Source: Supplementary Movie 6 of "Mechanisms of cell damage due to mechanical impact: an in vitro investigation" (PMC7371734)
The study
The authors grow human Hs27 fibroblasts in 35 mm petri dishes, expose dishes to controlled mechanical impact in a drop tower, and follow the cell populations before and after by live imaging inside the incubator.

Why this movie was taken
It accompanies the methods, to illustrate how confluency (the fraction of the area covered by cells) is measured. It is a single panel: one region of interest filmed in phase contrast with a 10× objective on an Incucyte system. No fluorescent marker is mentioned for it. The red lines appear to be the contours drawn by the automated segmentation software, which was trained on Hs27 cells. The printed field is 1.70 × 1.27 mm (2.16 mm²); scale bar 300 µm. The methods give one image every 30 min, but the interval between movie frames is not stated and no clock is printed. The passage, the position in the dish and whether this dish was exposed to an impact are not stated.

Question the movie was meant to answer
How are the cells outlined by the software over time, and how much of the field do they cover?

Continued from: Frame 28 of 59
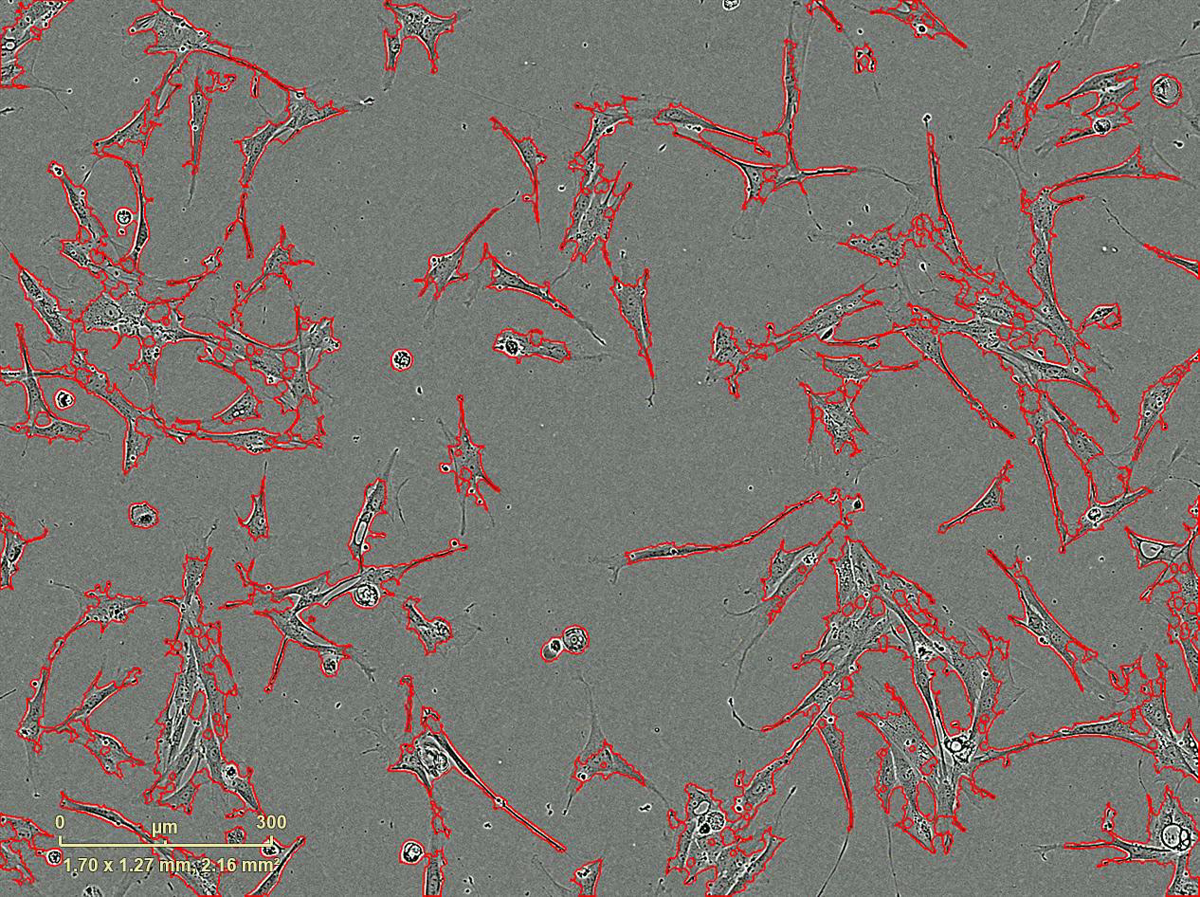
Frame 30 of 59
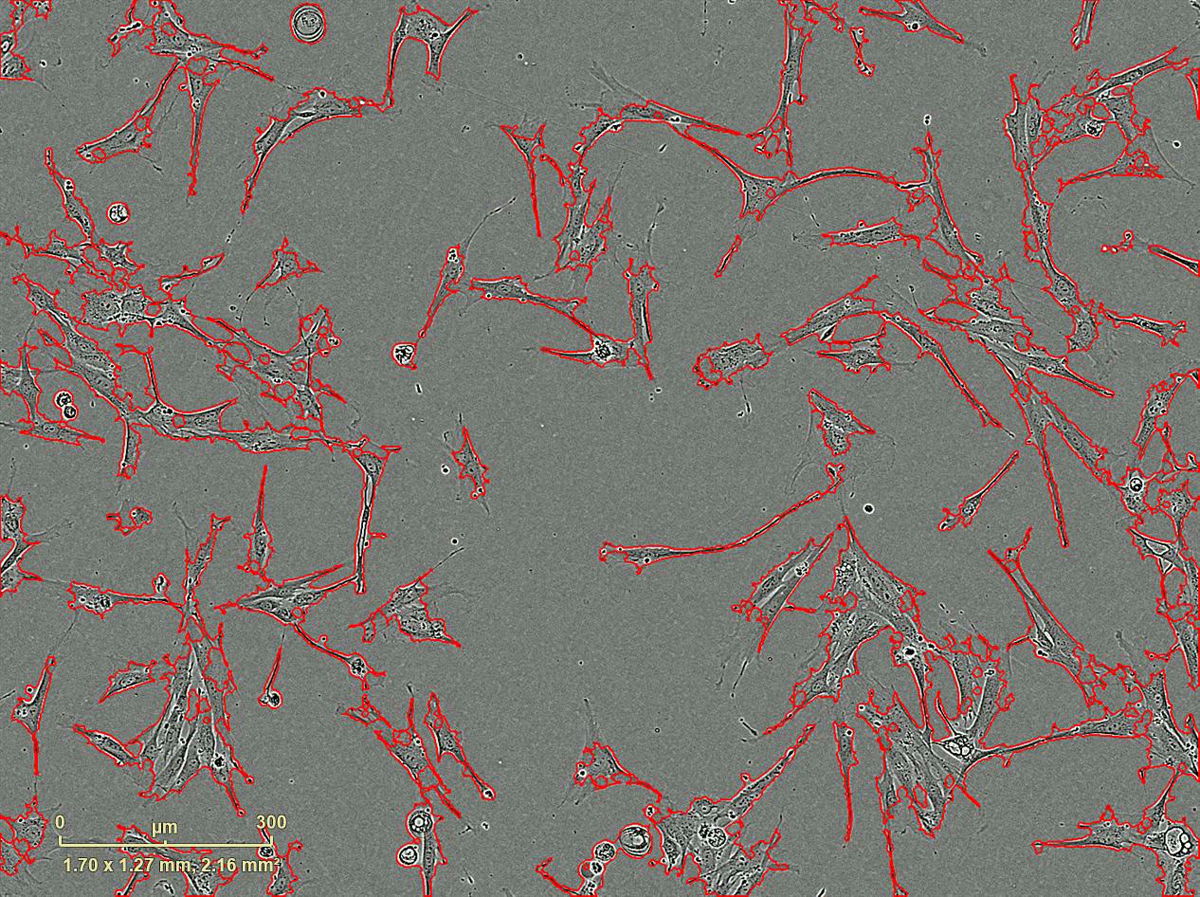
The fibroblasts are extending their network by exploratory arms, with links gained at one end often paid for at the other. On the upper right, a star-shaped cell's faint process reaches the upright spindle by the next image; the bridge is then robustly outlined, suggesting a contact that bears load. At top left, the forked cell grows a downward arm to a neighbour just as that neighbour loses its link to the left-hand group. A spindle lengthens until it meets the edge of the ring of cells, while the lower trio's long arm disappears, probably because its owner moved toward the granular cell.

Shape reversal continues: beside the right-hand group, a small triangular cell shrinks, then becomes a spindle, probably by protrusion at two opposed ends.

The ragged cell between the left groups stays attached and sprouts short projections, favouring late spreading over swelling. I see no clear division. Coverage looks roughly steady, so this is mainly rearrangement; fine processes and pale lamellae still escape the contours.

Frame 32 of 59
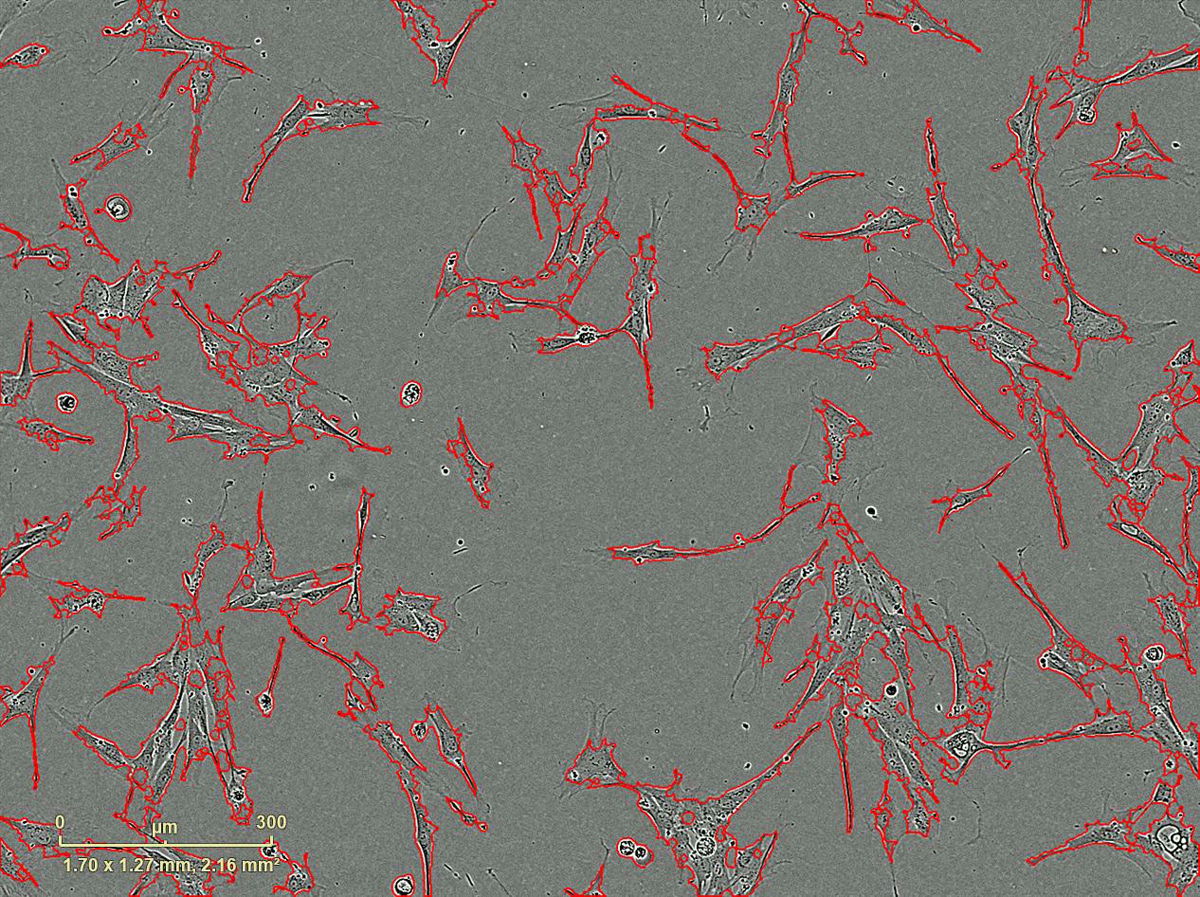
Links between the fibroblasts now fail faster than new ones form, so the network loosens, and one failure corrects my last note. The bridge to the upright spindle at upper right has a gap after one image and shortens further by the next, so it was a transient contact rather than a demonstrably load-bearing one. The forked cell at top left loses its new link at the first image, and the vertical spindle then separates from the ring of cells. Pulling forces probably exceeded what these narrow junctions could hold, though simple retraction of either partner is possible.

Elsewhere, cells re-extend. An isolated star-shaped cell near the ring draws into a spindle and appears to meet the group beside it. The lower cell of the right-hand chain broadens into a triangular lamella on a narrow stalk, suggesting a wide front and trailing tail. The ragged latecomer keeps enlarging, consistent with spreading.

I see no clear division, and coverage appears level; the contours split some cells and miss pale lamellae.

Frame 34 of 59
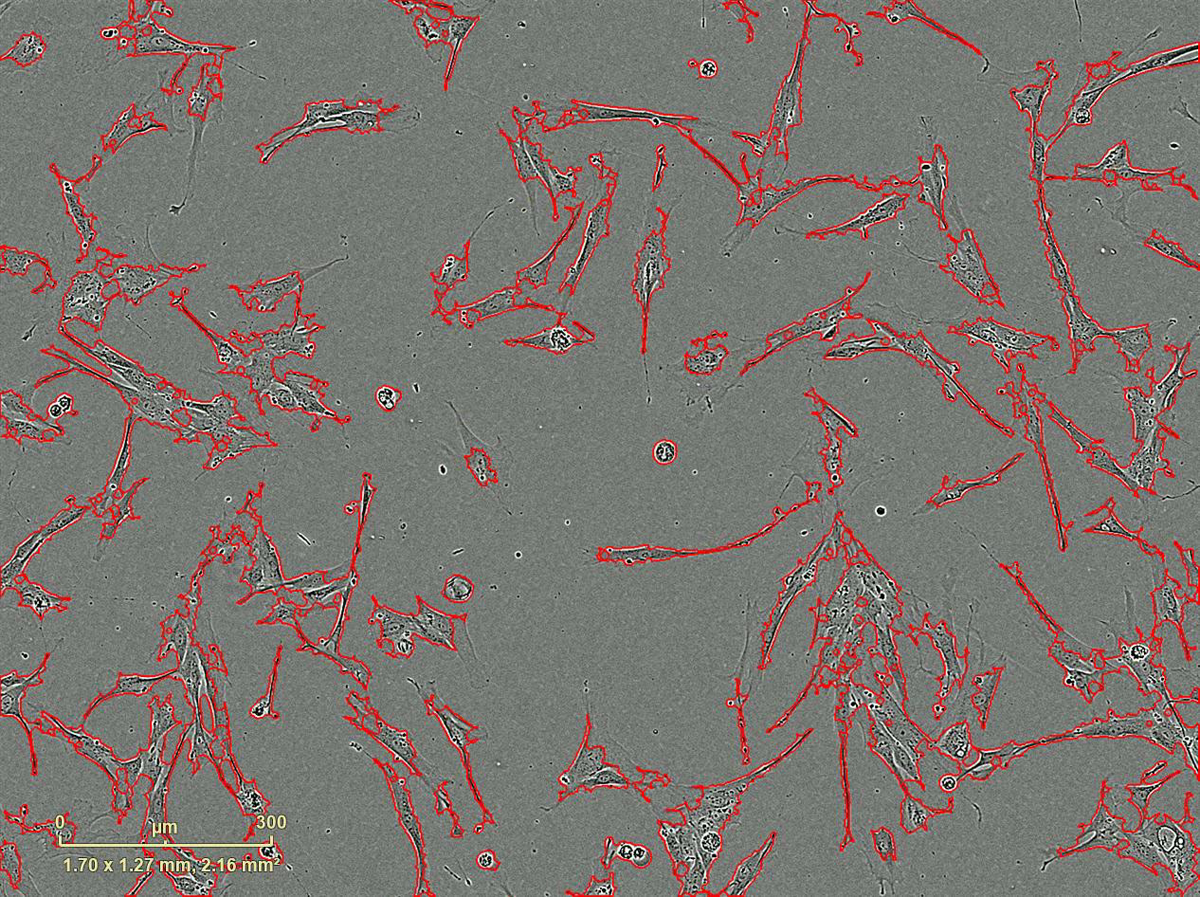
The fibroblasts keep their network in turnover: contacts are rebuilt in some places while tension or retraction breaks them elsewhere. At upper right, the star-shaped cell and the curved spindle beside it become one continuous arm that reaches the upright spindle, so the lost bridge is remade, though outlines cannot show whether a junction formed. At lower left, the bundle's upper cell meets its neighbour in the trio. Conversely, a cell leaves the left end of the right-hand group and contracts into a small ragged body. Nearby, two linked cells separate, each becoming more compact, probably as rear adhesions release.

The triangular lamella on its stalk splits into two lobes, suggesting competing fronts within one cell rather than a settled direction.

At far left, a single dark sphere becomes a doublet after one image and stays double. It had looked double before this interval too, so two loosely stuck spheres that overlap or separate fit better than division.

Coverage stays roughly level; the contour now misses most of the pale tail at top left.

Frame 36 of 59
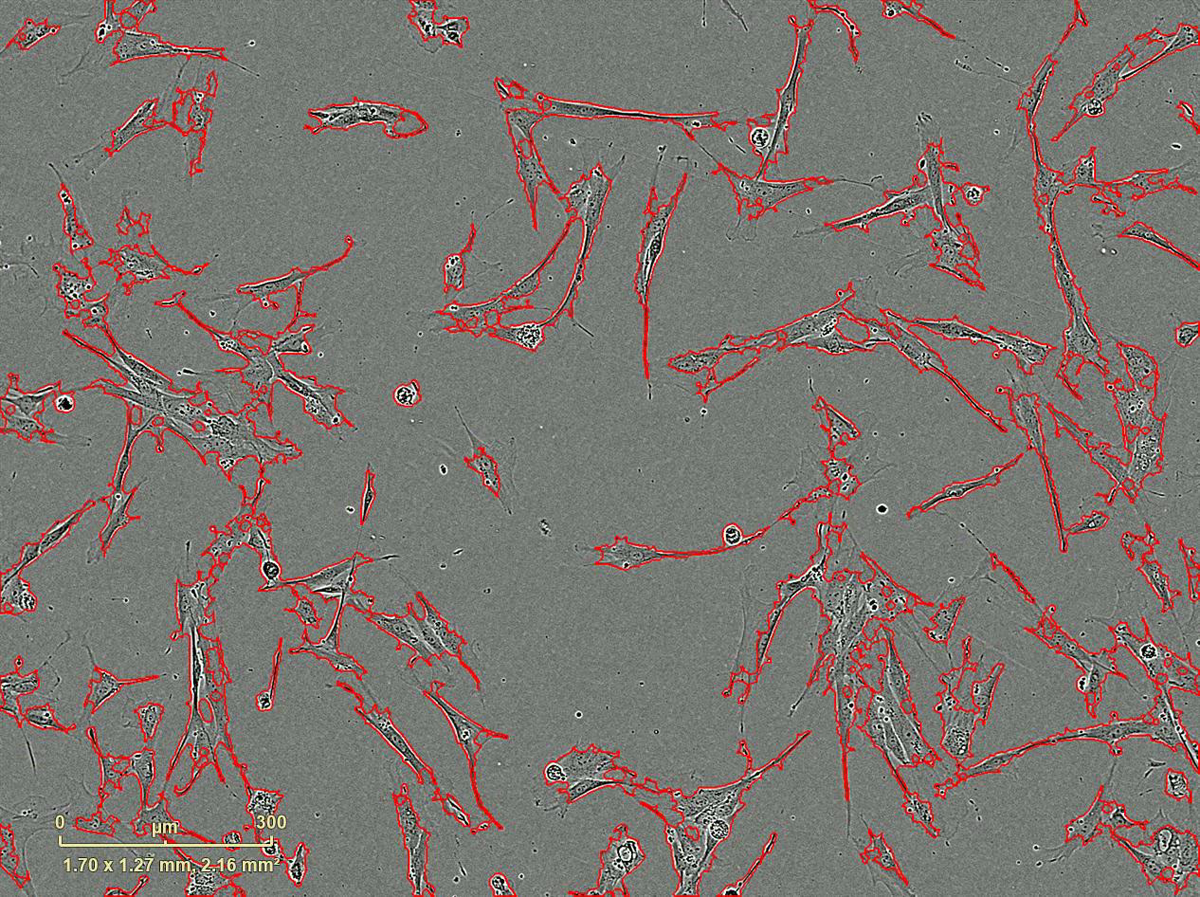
The fibroblasts keep trading contacts, and one exchange joins two formerly separate groups. At left, the arched cell puts thin processes up toward the bundle above; one meets it an image later, probably a protrusion stabilised on contact. Just to the right, a spindle's long arm gaps and then is lost, leaving the cell short and isolated, while a neighbouring pair elongates and swings alongside the group. The rebuilt bridge at upper right fails again as the curved spindle pulls back, so that link probably never became firm.

Shortening proves reversible once more: the small ragged body re-elongates and rejoins the right-hand group, and another spindle docks above it. The long pale tail at top left is outlined for one image, then is gone, fitting rear release.

The far-left doublet returns to one sphere, which favours transient sticking over division. On the arched group, a spindle present one image earlier now bears a dark, haloed sphere in line with its retained upper end. Mitotic rounding of that spindle therefore fits better than a sphere settling on top, though neither is proven. Coverage looks roughly level.

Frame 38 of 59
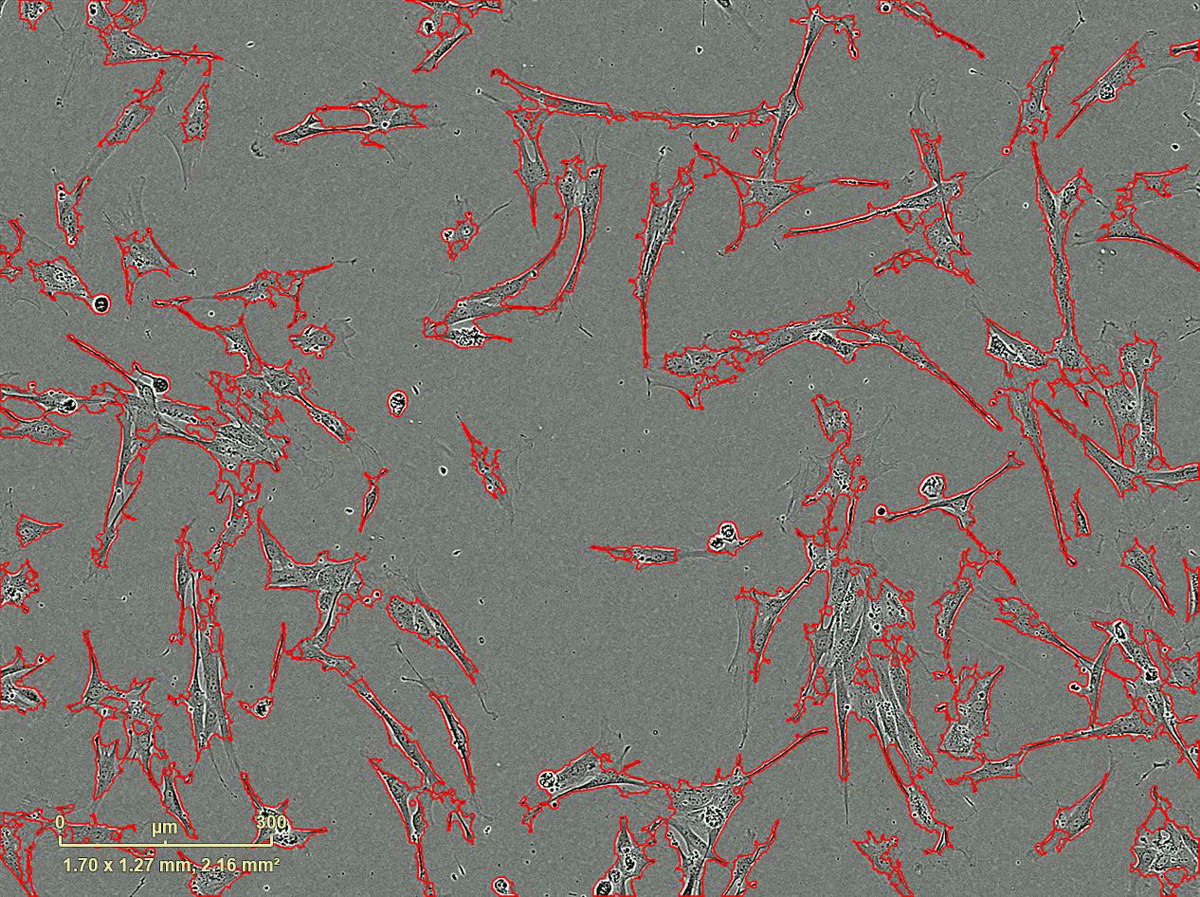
Several attached fibroblasts now round up where they were spread, which points to the start of scattered division. On the arched group, the dark sphere flattens after one image into an elongated body with two dense spots, so it was probably the spindle itself rather than a visitor. On the right-hand group, another cell is a dark sphere held by its processes for one image, then a thick spindle again. By the current image two more have rounded: a star-shaped cell beside the granular cell at left, and a cell on the long left bundle. Rounding at mitotic entry, when adhesions are dismantled, fits this better than death, because the earlier pair re-spread promptly; no nuclear marker confirms it.

Elsewhere a lone spindle shifts toward branching. In the gap below the right-hand group, this cell first lengthens and bulges mid-body, then carries a third arm. The arm lies where a neighbour's beaded tail ran an image earlier, so it may be a new protrusion following that track, or the stranded tail joined to the cell.

At top centre, the horizontal and upright spindles come to meet, whereas the vertical chain at upper right parts. The compact spindle at upper left opens into what look like two joined bodies without rounding first, so overlapping neighbours separating is likelier than division. Coverage rises slightly.

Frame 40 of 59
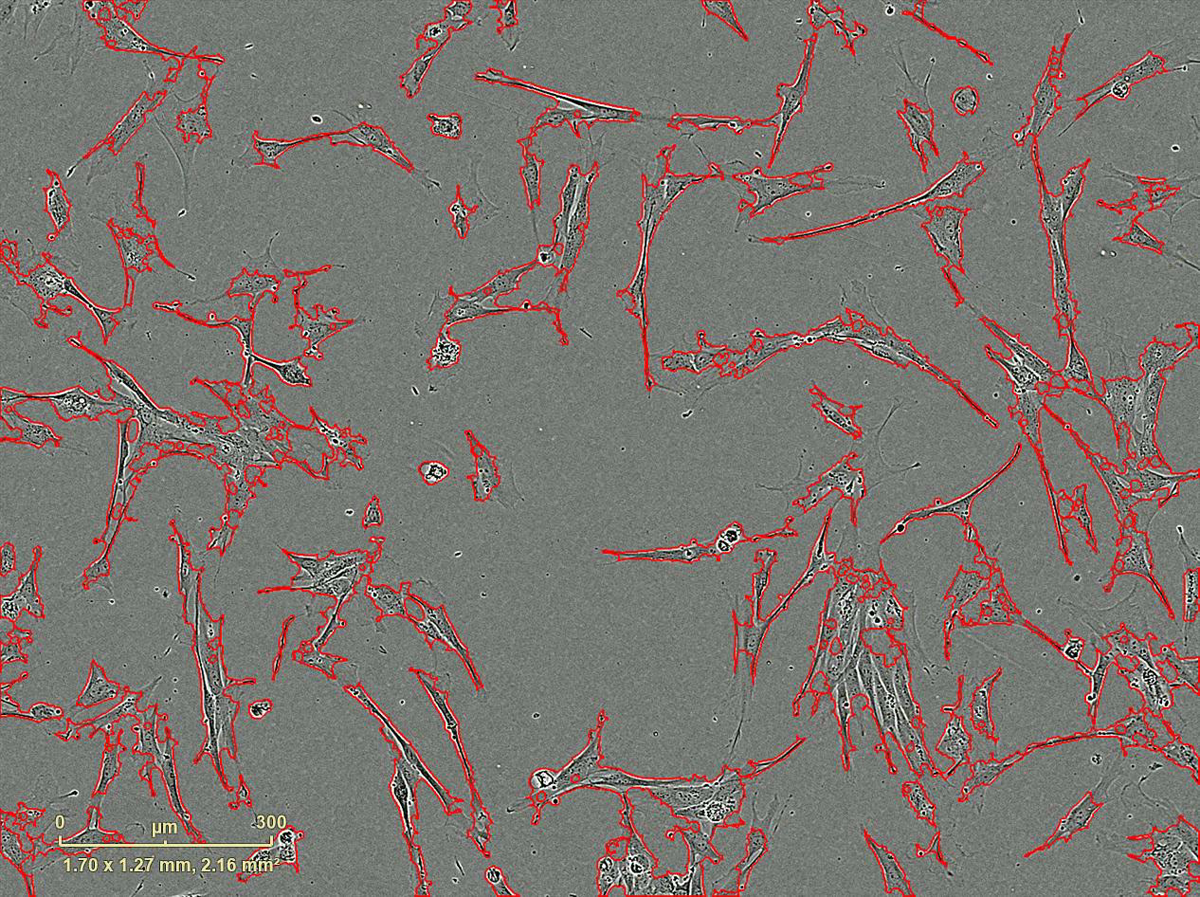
Two of the fibroblasts that had rounded now appear to divide, one of them leaving a convincing daughter pair. Beside the granular cell at left, the dark sphere lengthens into a dense oblong after one image and is now a dumbbell: a cell body at each end of a thin bridge. That sequence is expected when a contractile ring pinches the cell and the daughters rebuild adhesions and crawl apart; in human fibroblasts such crawling can even rupture the bridge (PMC5823655). On the long left bundle, the other sphere becomes a dark doublet, then flat, tapered bodies, which also fits, although neighbours hide the daughters. Both cells were spread before rounding, so late attachment does not explain them.

Just right of that bundle, a spindle reaches a small lone cell through a long process, then is back against the group an image later while the small cell stays behind, compact. That contact probably never bore load. A dark, tapered body also hangs by a tail from the bundle's upper edge.

Elsewhere, the three-cell junction at upper right and the column above the central bundle come apart, whereas the open-centre spindle bends its upper end to meet the star-shaped cell. The three-armed cell's lower arm now joins neighbours below, which favours a real protrusion. Coverage stays roughly level.

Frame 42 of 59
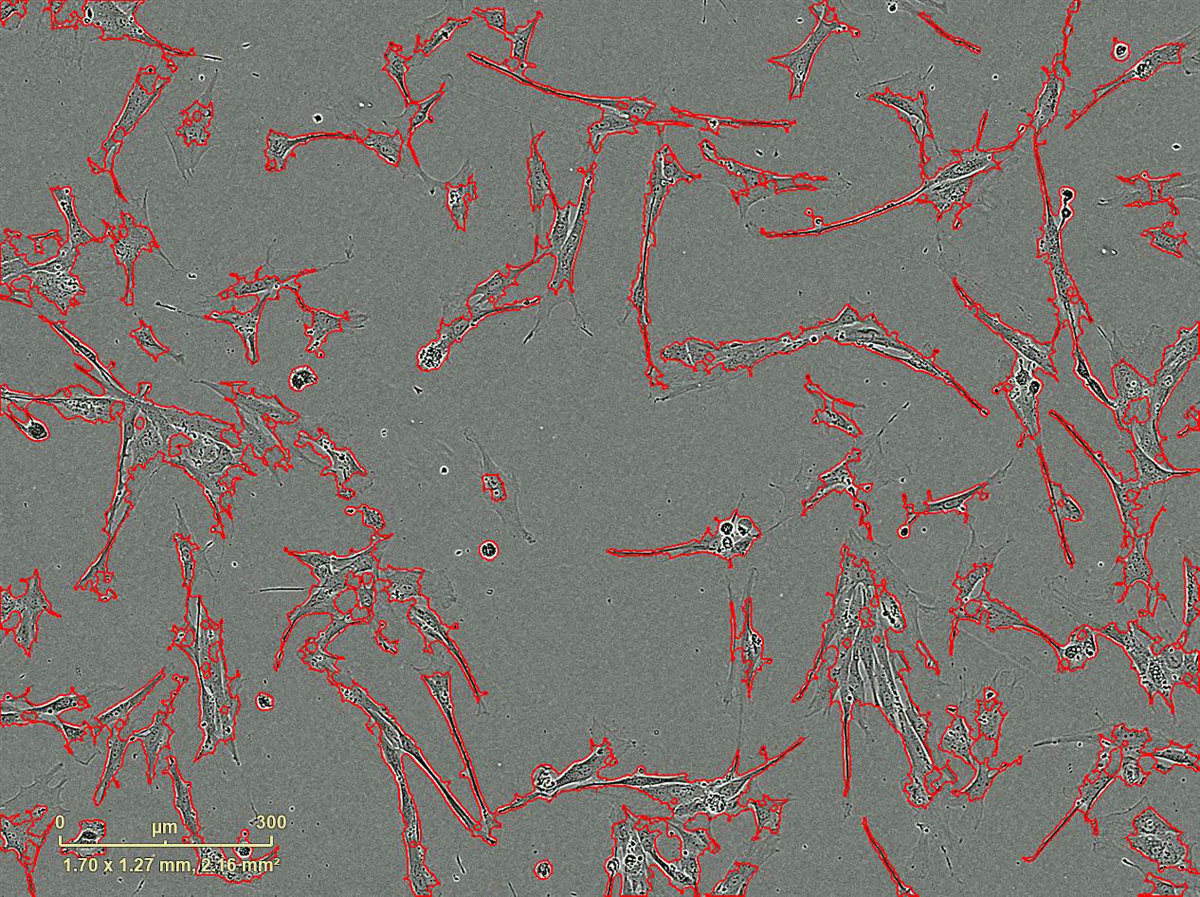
The fibroblasts go on dividing in a scattered way while long arms are lost to retraction. Beside the granular cell at left, the dumbbell's bridge is gone after one image and the lower body spreads as a separate small cell, as expected of a daughter. On the vertical chain at right, a small spindle becomes a dark rounded body on a tail, then a dark doublet at the same site. Rounding followed by cleavage is the best reading, although fragmentation of a dying cell cannot yet be excluded. Above the long left bundle, the dark tapered body comes free of its tail, becomes a smooth sphere, and by the current image has a ragged, uneven outline; mitosis, detachment or death all remain possible.

The long arm spanning the lower right gaps and then parts, leaving a compact triangular cell and a pale remnant, as expected if tension beats adhesion. The three-armed cell drops its lower arm, briefly touches the right-hand chain, then shortens along a faint beaded trail. In contrast, the curved spindle at upper right reaches the vertical chain and holds on while its lower neighbour merges with it in outline. Coverage stays roughly level.

